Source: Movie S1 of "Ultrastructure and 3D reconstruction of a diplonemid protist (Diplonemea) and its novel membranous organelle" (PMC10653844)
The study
Diplonemids are heterotrophic marine flagellates (Euglenozoa) whose cell architecture is poorly known. The authors isolated strain YPF1808 from plankton of Yokosuka, Japan, into clonal axenic culture (Hemi medium, 13 °C) and characterised it by light, fluorescence and electron microscopy, with 3D reconstruction of whole cells.

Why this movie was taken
It is part of the basic light-microscopy description of the species. It shows live cells by differential interference contrast (DIC); the paper mentions no treatment for it. There is no fluorescent marker: grey relief reflects differences in optical path, not a specific molecule. It is a single view, and the first and last frames carry no labels, clock or scale bar. Frame interval and real duration are not stated. As a guide to size, the paper measures cells from fresh cultures at 10.1 to 23.4 µm long and 5.9 to 12.9 µm wide. Cells of this species have two flagella.

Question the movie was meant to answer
How do live cells of this species look and move, and do their body shape and the way they move change over time?

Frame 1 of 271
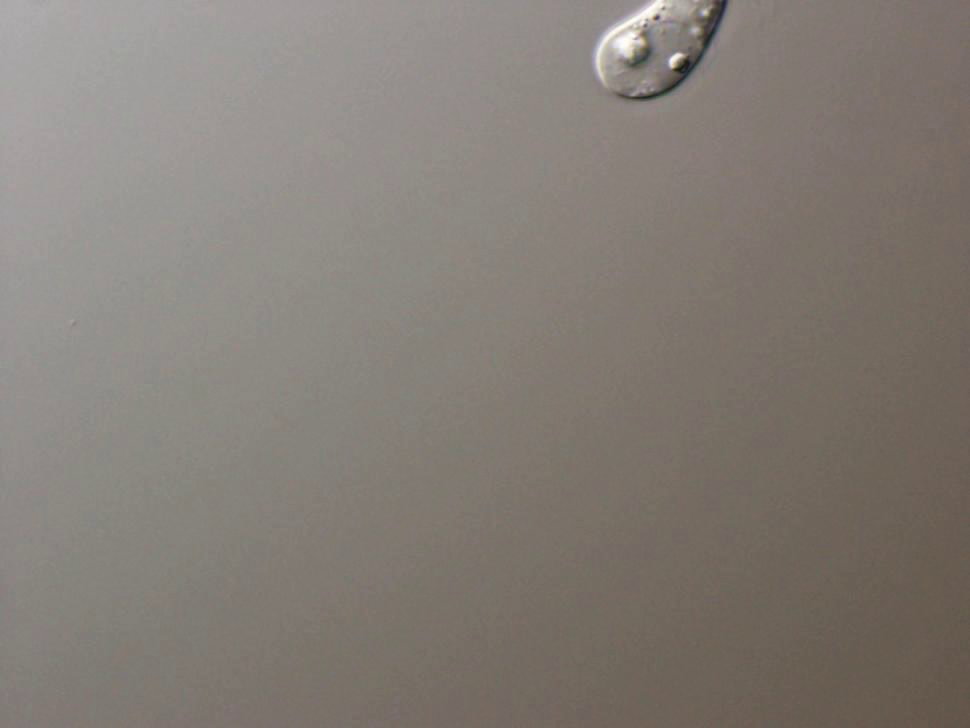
The system is a single free-living euglenozoan, *Lacrimia vacuolata*, a heterotroph that lives in the plankton and is grown here in axenic medium, so no free-living bacteria or prey should be present. In diplonemids generally, two flagella emerge from a pocket near the front of the cell, beside the feeding apparatus. A corset of microtubules beneath the plasma membrane supports the body, yet *Diplonema* cells still contract, stretch, writhe and twist (metaboly; PMC5845003). The movie asks how much of this cell's movement comes from flagellar beating and how much from body deformation, and whether either changes with time.

At the start, one cell lies partly in view, with a smooth, intact outline: one end is broad and rounded, and the body narrows away from it, consistent with a teardrop form. The broad end holds mostly clear contents with a large rounded body and a smaller, highly refractile inclusion, while granules crowd the narrower part. Earlier work on this strain found a large posterior vacuole, with strontium sulphate (celestite) crystals in small compartments around it (PMC9972996). The clear region is therefore probably that vacuole, which hints that the broad end is the rear, and the refractile bodies may be crystal deposits, though DIC alone cannot tell them from lipid or other stores. No flagellum is resolved, so I can't yet say whether the cell is swimming, gliding or resting.

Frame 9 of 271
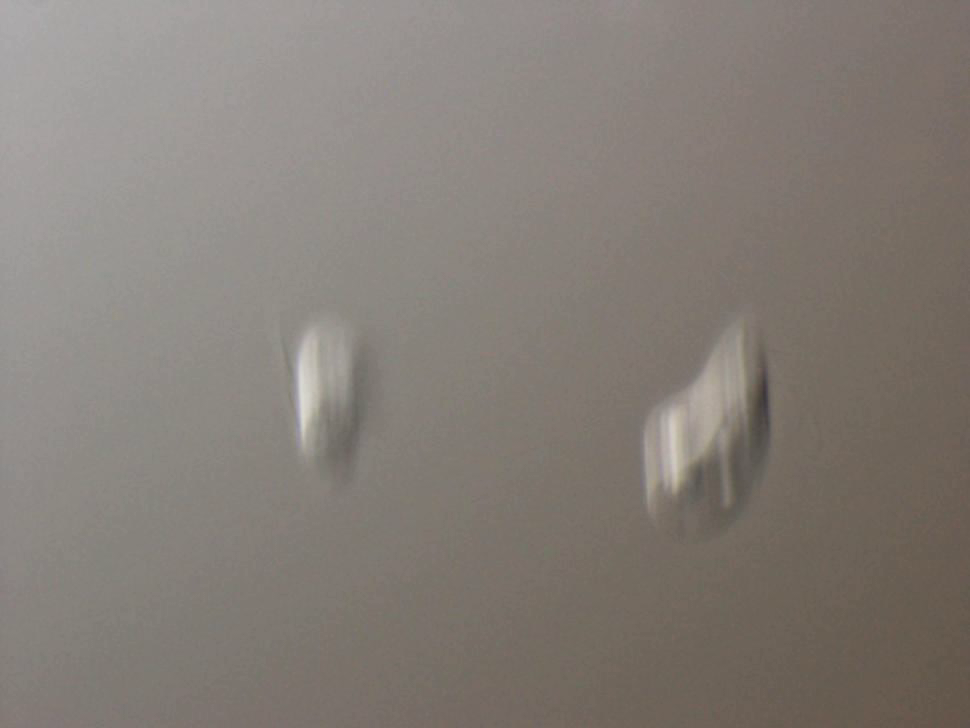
Neither cell shows clear swimming here. A second cell comes into view, and both travel the same way by about the same distance, with parallel smears, so the field was most likely moved to bring them in. This jump therefore says nothing about flagellar thrust or which end leads.

What belongs to the first cell is its shape. Its whole outline is now in view, with the broad end continuing into a tapered, bent narrow end, which supports the teardrop reading. The narrow part curves a little more before the fast shift. This could be slight bending of the body, allowed by a pliable microtubule corset, or the cell rolling, since its two refractile bodies also change appearance. The large body and small inclusion keep roughly their places in the broad end, so I see no sign of strong cytoplasmic flow. Faint thin lines beside both cells may be flagella, but I can't trace either to its base.

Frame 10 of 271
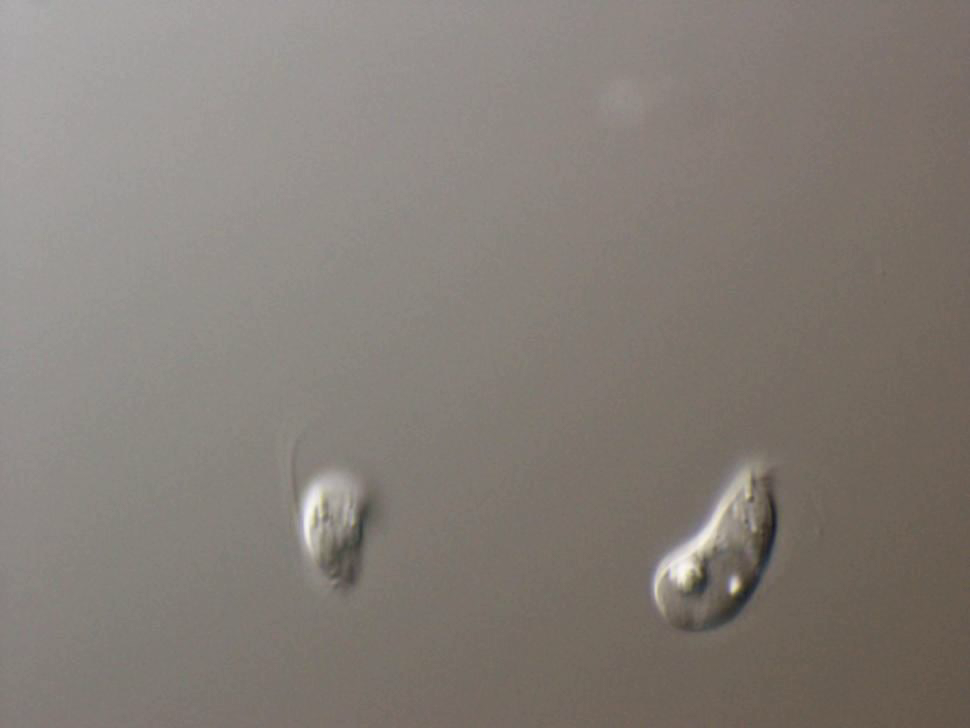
Neither cell has visibly swum: both are displaced again by nearly the same amount in the same direction, as expected if the field is still being moved. With the smear gone, the first cell's organisation is clearer. It remains a bent teardrop, and the granular cytoplasm is packed into the narrow part while the smooth, clear contents fill the broad end, with the two refractile bodies still in it. A large vacuole there would explain this polarity.

The narrow tip carries short, wispy projections and an elongated relief just inside. These could be flagellar bases and the pocket or feeding apparatus, which would make this end the front, but DIC alone can't settle it.

The second cell has a long, thin filament curving along its flank and past its rounded end. It is very probably a flagellum, although its base is unresolved and I see no beat.

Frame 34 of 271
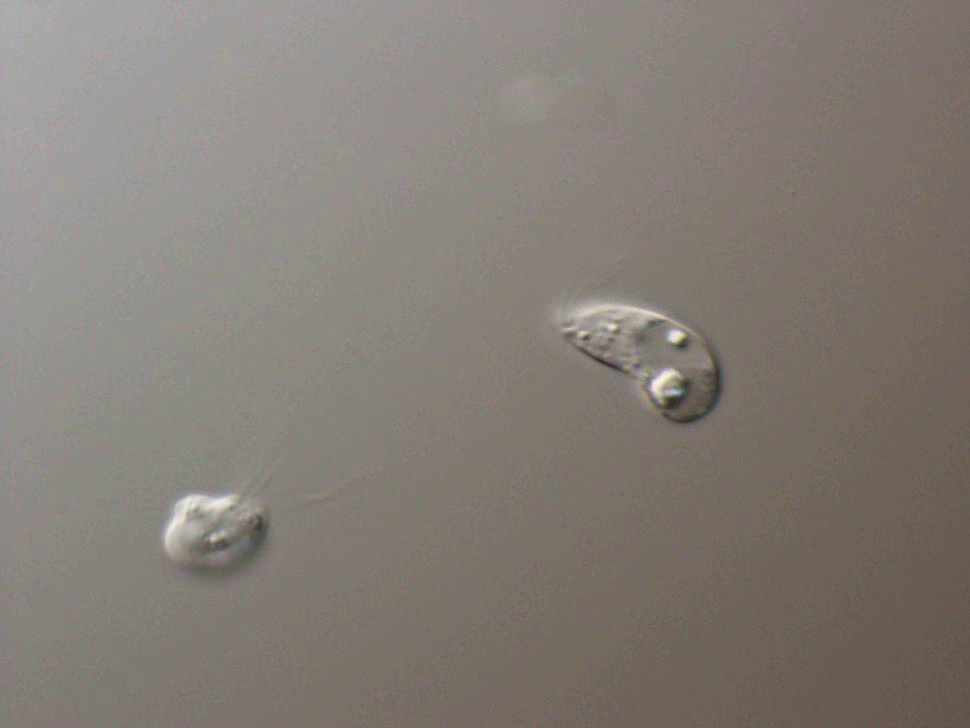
Both cells are now moving under their own power, and the first one settles the polarity: the narrow end is the front. Thin flagella extend from its tip and sweep back along the convex side, as that tip leads the cell forward about one body length while the heading swings round by roughly a right angle. Some drift contributes, and the last sideways shift is mostly the field moving again, but neither explains the turn.

The cell turns toward its concave side, and its bend deepens late in the turn. Probably asymmetric beating provides the torque and the curved body biases the path, though a slight roll could exaggerate the bend. The refractile bodies stay put around the smooth-edged clear compartment, so this is bending without mass flow of contents.

The second cell pivots further while travelling little. Its narrow end swings round, and its outline goes from elongated to notched to compact, through metaboly, tilting or both. Long filaments beside it, very probably its flagella, outreach the body.

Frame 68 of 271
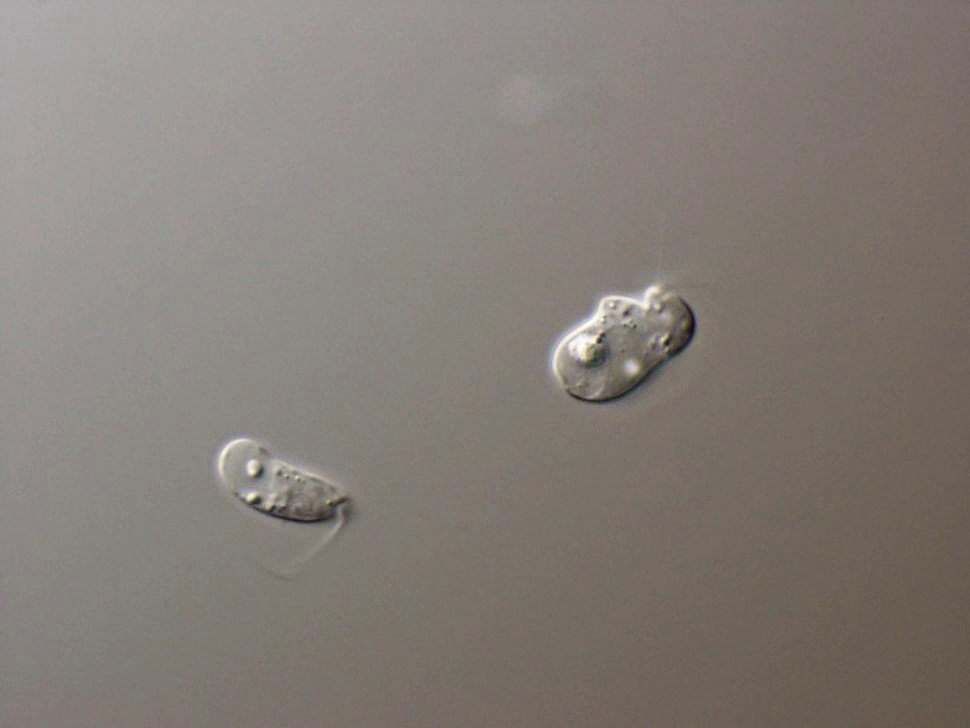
The first cell is now pivoting almost on the spot and then changing shape. Its narrow front sweeps through more than half a circle, still toward the concave side, while the body moves less than its own length. The second cell turns the opposite way, so each must generate its own torque, probably through its flagella.

Late in the turn, the first cell shortens and its inner side buckles into a granule-filled bulge, with a deep notch beside the flagellar exit. Rolling alone would hardly produce this, so it is strong evidence for metaboly, probably local bending of the microtubule-supported surface. The two refractile bodies stay in the rear, so contents shift locally rather than streaming.

The second cell goes from rounded to an elongated teardrop, perhaps partly by tilting into the focal plane, then advances about a body length, narrow end first. A flagellum now traces clearly to that tip and curves back alongside the body, confirming the same front in both cells.

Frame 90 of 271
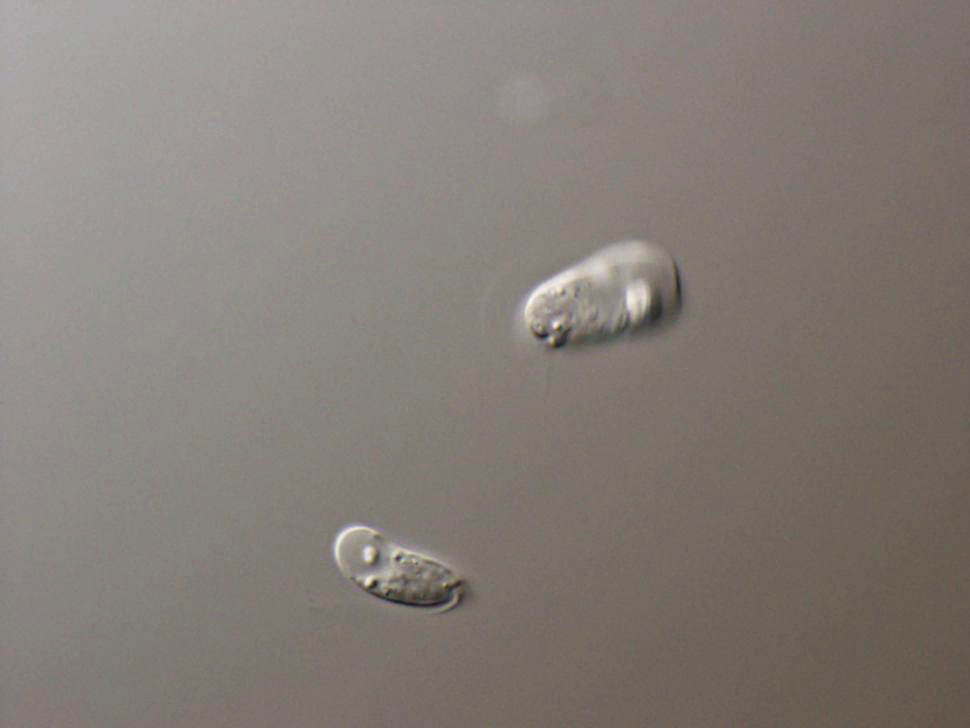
The first cell reverses its deformation while it keeps turning, so its metaboly is temporary. The notch opens, the granule-filled bulge flattens back into the front half, and the body lengthens again into a smooth, gently curved form. Probably the flexible microtubule corset restores this shape, by elastic recoil or active sliding, though the frames can't separate these. The large refractile body stays in the rear throughout.

The cell's front swings roughly 150° more toward its concave side, faster once the body has straightened, while the cell travels little. Flagella fan out from the tip during this turn, so they remain the likely source of torque. Front and then rear leave focus, showing that the body also tilts.

The second cell does the opposite: it hardly changes shape and swims about one body length forward, its flagellum hooked back from the tip along its flank. Its heading rocks away and returns, and its rear briefly defocuses, suggesting a wobbling, perhaps helical, path. Strong deformation is therefore not needed for forward swimming.

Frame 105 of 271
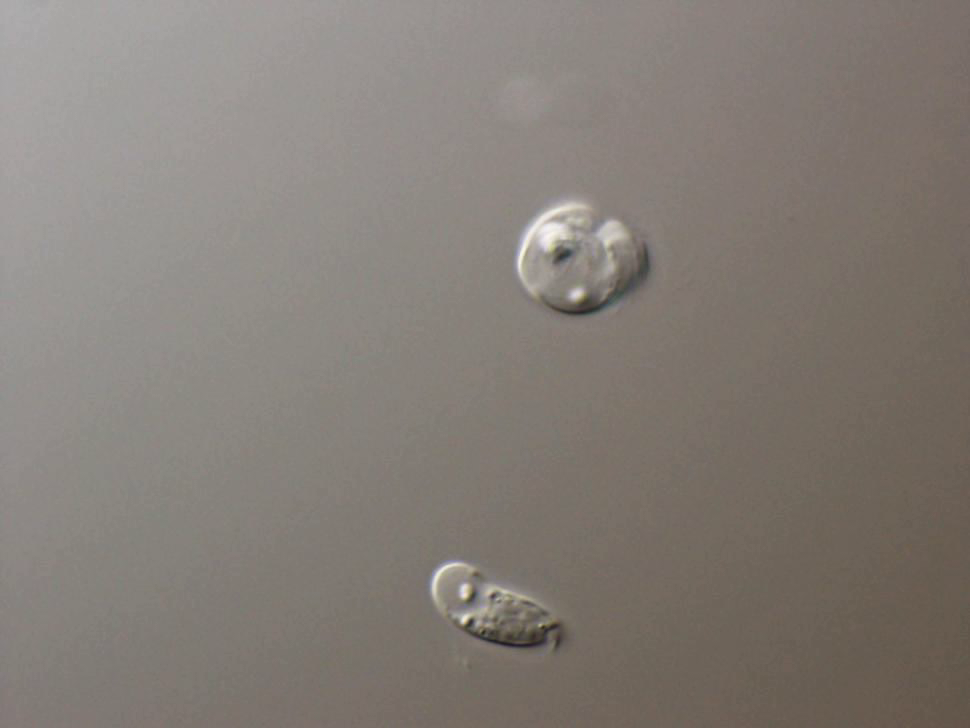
The first cell begins a second round of metaboly, so its earlier deformation was not a one-off. It first returns to focus still elongated; then the front blunts, the inner side buckles into the same kind of granule-filled bulge, and the front narrows to a beak and curls inward. It ends as a compact, nearly round cell with a notch beside a defocused lobe, probably the folded front. Tilting contributes to the final shortening, but the notch and bulge form while the cell is in focus. The clear rear keeps a smooth outline, perhaps because a turgid vacuole resists buckling while the granular region yields.

The cell makes little headway, and most of its rotation comes late and fast: both refractile bodies swing round together, so the rear turns as a unit without streaming. Just before, long flagella reach well ahead of the front, so they do not always trail.

The second cell advances steadily by about two-thirds of its length, with almost constant shape and heading. No wobble is evident here, so my helical-path suggestion gains no support.

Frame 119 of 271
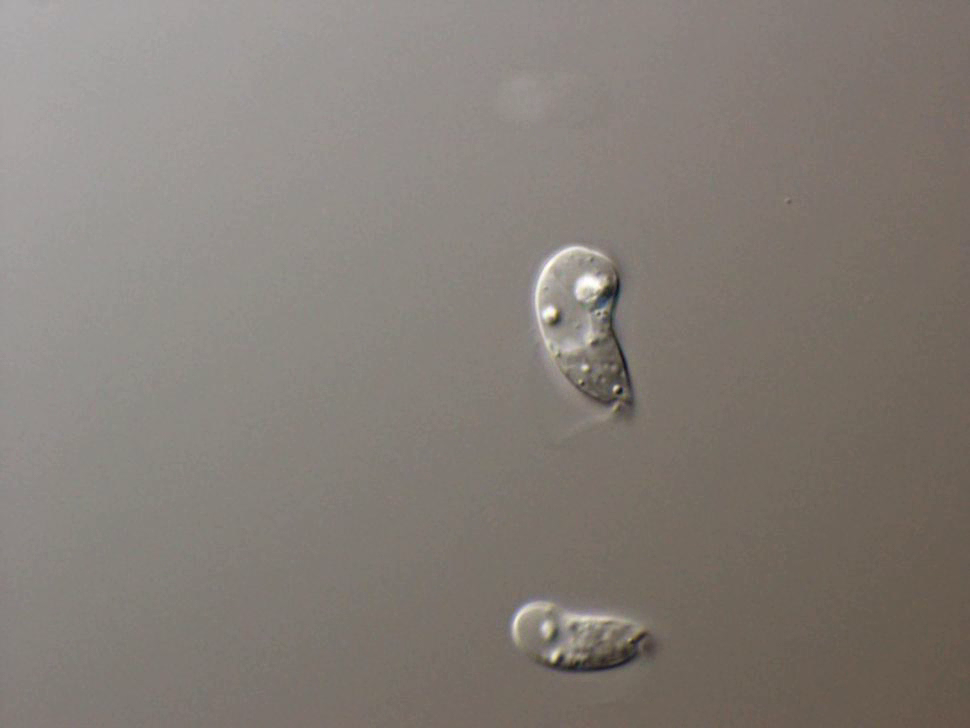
The first cell reverses its second folding and switches from spinning to swimming. While still compact it turns about three-quarters of a circle toward its concave side, carrying the folded front and both refractile bodies round together. A rounder body meets less rotational drag, so the same flagellar torque could spin it faster. The lobe then extends into a narrow, granular front and rotation nearly stops. Some of this lengthening is the front tilting back into focus, but the notch has clearly opened.

The cell then advances about a quarter of its length, flagellar tip first, and a flagellum sweeps off toward its convex side. It holds this heading even as the concave side indents further, so body curvature alone does not set turning, which weakens my earlier suggestion; a change in flagellar beating is more likely.

The second cell swims steadily about 60% of its length with little change of shape. Its rear briefly defocuses and its heading shifts slightly, modestly reviving the wobble idea.

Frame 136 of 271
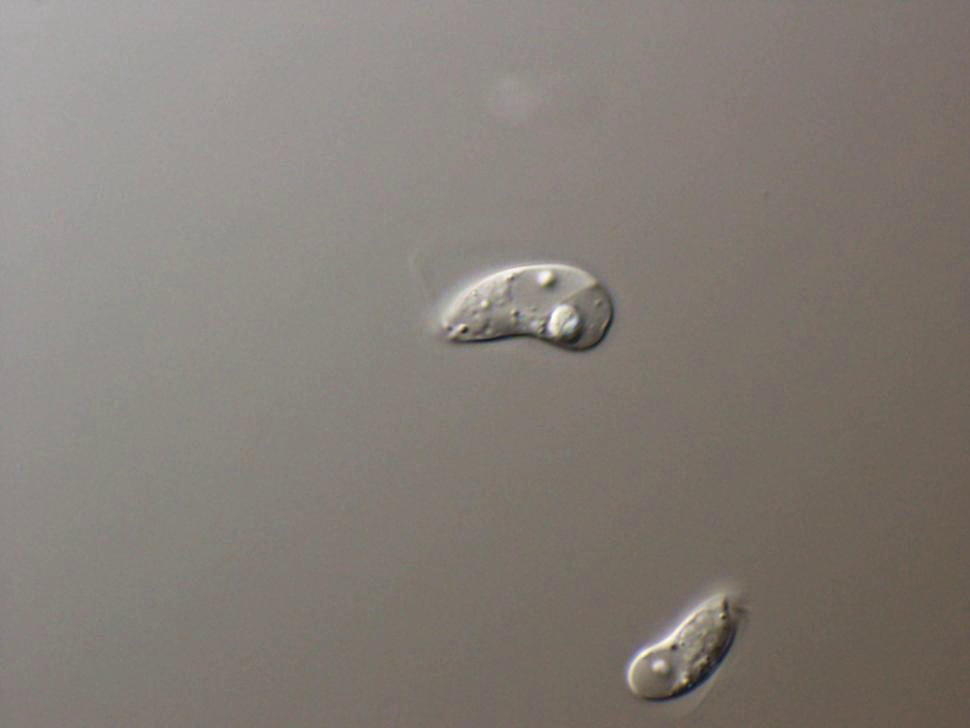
The first cell switches from straight swimming back to spinning, this time without folding. Its front sweeps about 260° toward the concave side while the body travels less than half its length. The turn starts abruptly and nearly stops by the end. The cell stays elongated throughout and its concave side is almost flat just before the fastest phase, so neither a rounded body nor a deep bend is needed for fast rotation. This weakens my low-drag explanation and favours a change in flagellar beating. A flagellum reaches out on the convex side, where its thrust could push the tip inward. The front blurs while turning, so tilt contributes.

A thin seam crosses the clear rear from the large refractile body to the cell edge, as it did more faintly in the earlier turns, so it is probably a standing structure seen from some angles. It may be the border between two adjoining vacuoles rather than one.

The second cell swims forward, then pivots about 50°, also toward its concave side, with a flagellum trailing along its convex flank. Both cells can thus alternate swimming with turning.

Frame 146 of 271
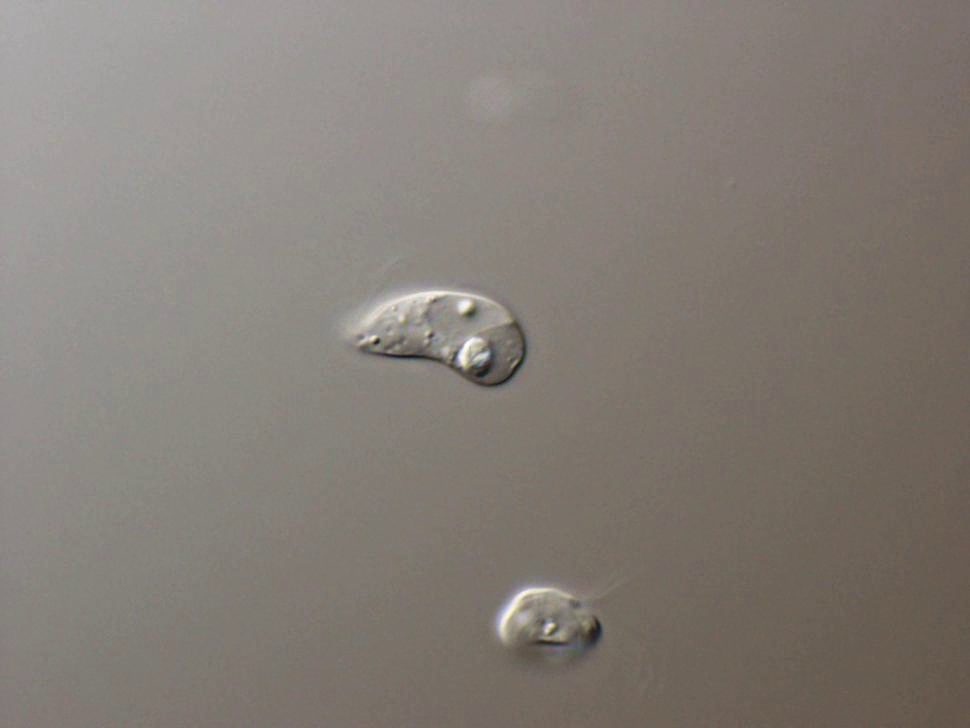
The second cell reverses, so the narrow end does not always lead. After a small forward advance, its front swings about 50–60° away from the formerly concave side. The body then moves rear-first by most of its length, much more than the slight drift of the background specks. It backs at about 0.15 body lengths per frame, roughly three times the pace of its earlier forward travel, so this is a change of motor state and not merely a turn. Meanwhile its flagella, until now swept back along the body, reach ahead of the front, and two separate filaments are visible by the end, so they probably push it backward through a changed beat direction or waveform. The cell also goes from elongated to compact. Loss of focus shows that tilting or rolling contributes, so metaboly is possible but unproven. This turn means the concave side does not dictate turning direction.

The first cell has stopped spinning and glides smoothly forward about 40% of its length, tip first, with almost constant heading even as its concavity deepens. Its flagellum repeatedly changes between raised and hooked shapes on the convex side, consistent with beating, so flagellar activity continues without turning the body. The seam and both refractile bodies hold their places, supporting a stable boundary in the rear.

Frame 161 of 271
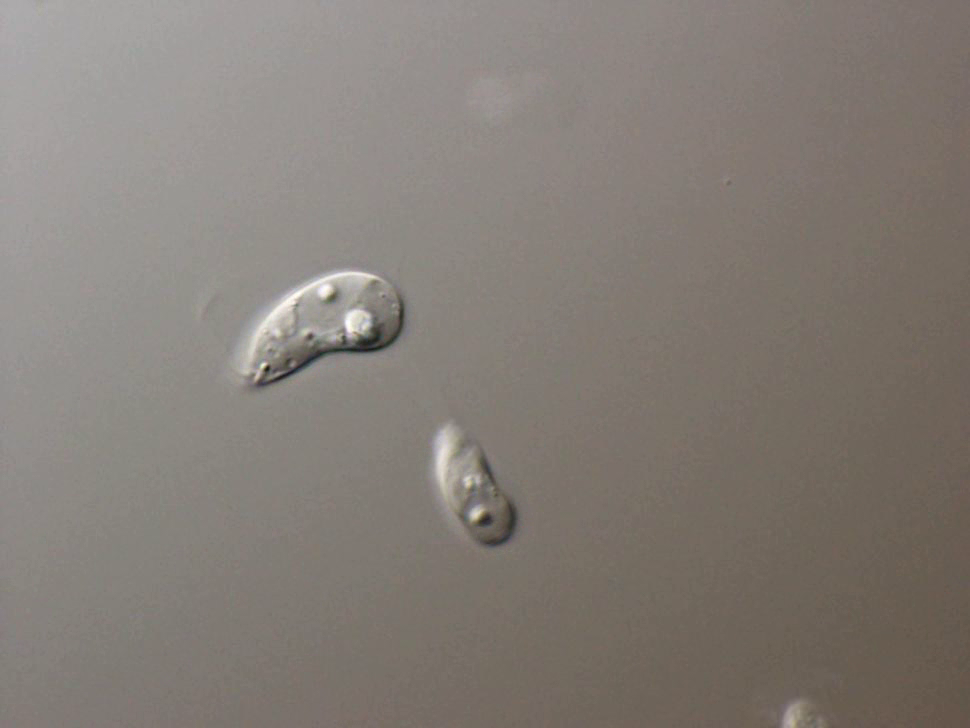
The second cell ends its reversal and swims forward again, so backing was a brief episode rather than a lasting change of polarity. It first pivots while nearly round, with a ring-like boundary around a refractile body, then elongates again as its front swings round. That circular view suggests the cell was standing end-on, so much of its earlier compaction was probably tilt, although some metaboly remains possible. Narrow end first, it travels about 1.3 body lengths toward the first cell, with flagella reaching ahead of its tip. It then slips about a fifth of a length rear-first while the background stays still, possibly a second short reversal; no contact is visible.

The first cell swims steadily forward about two-thirds of its length and curves roughly 30° toward its concave side, mostly late. Its flagellum keeps changing shape on the convex side, so a slight asymmetry in beating could produce this gentle turn without another spin or fold. Its refractile bodies hold their places in the rear.

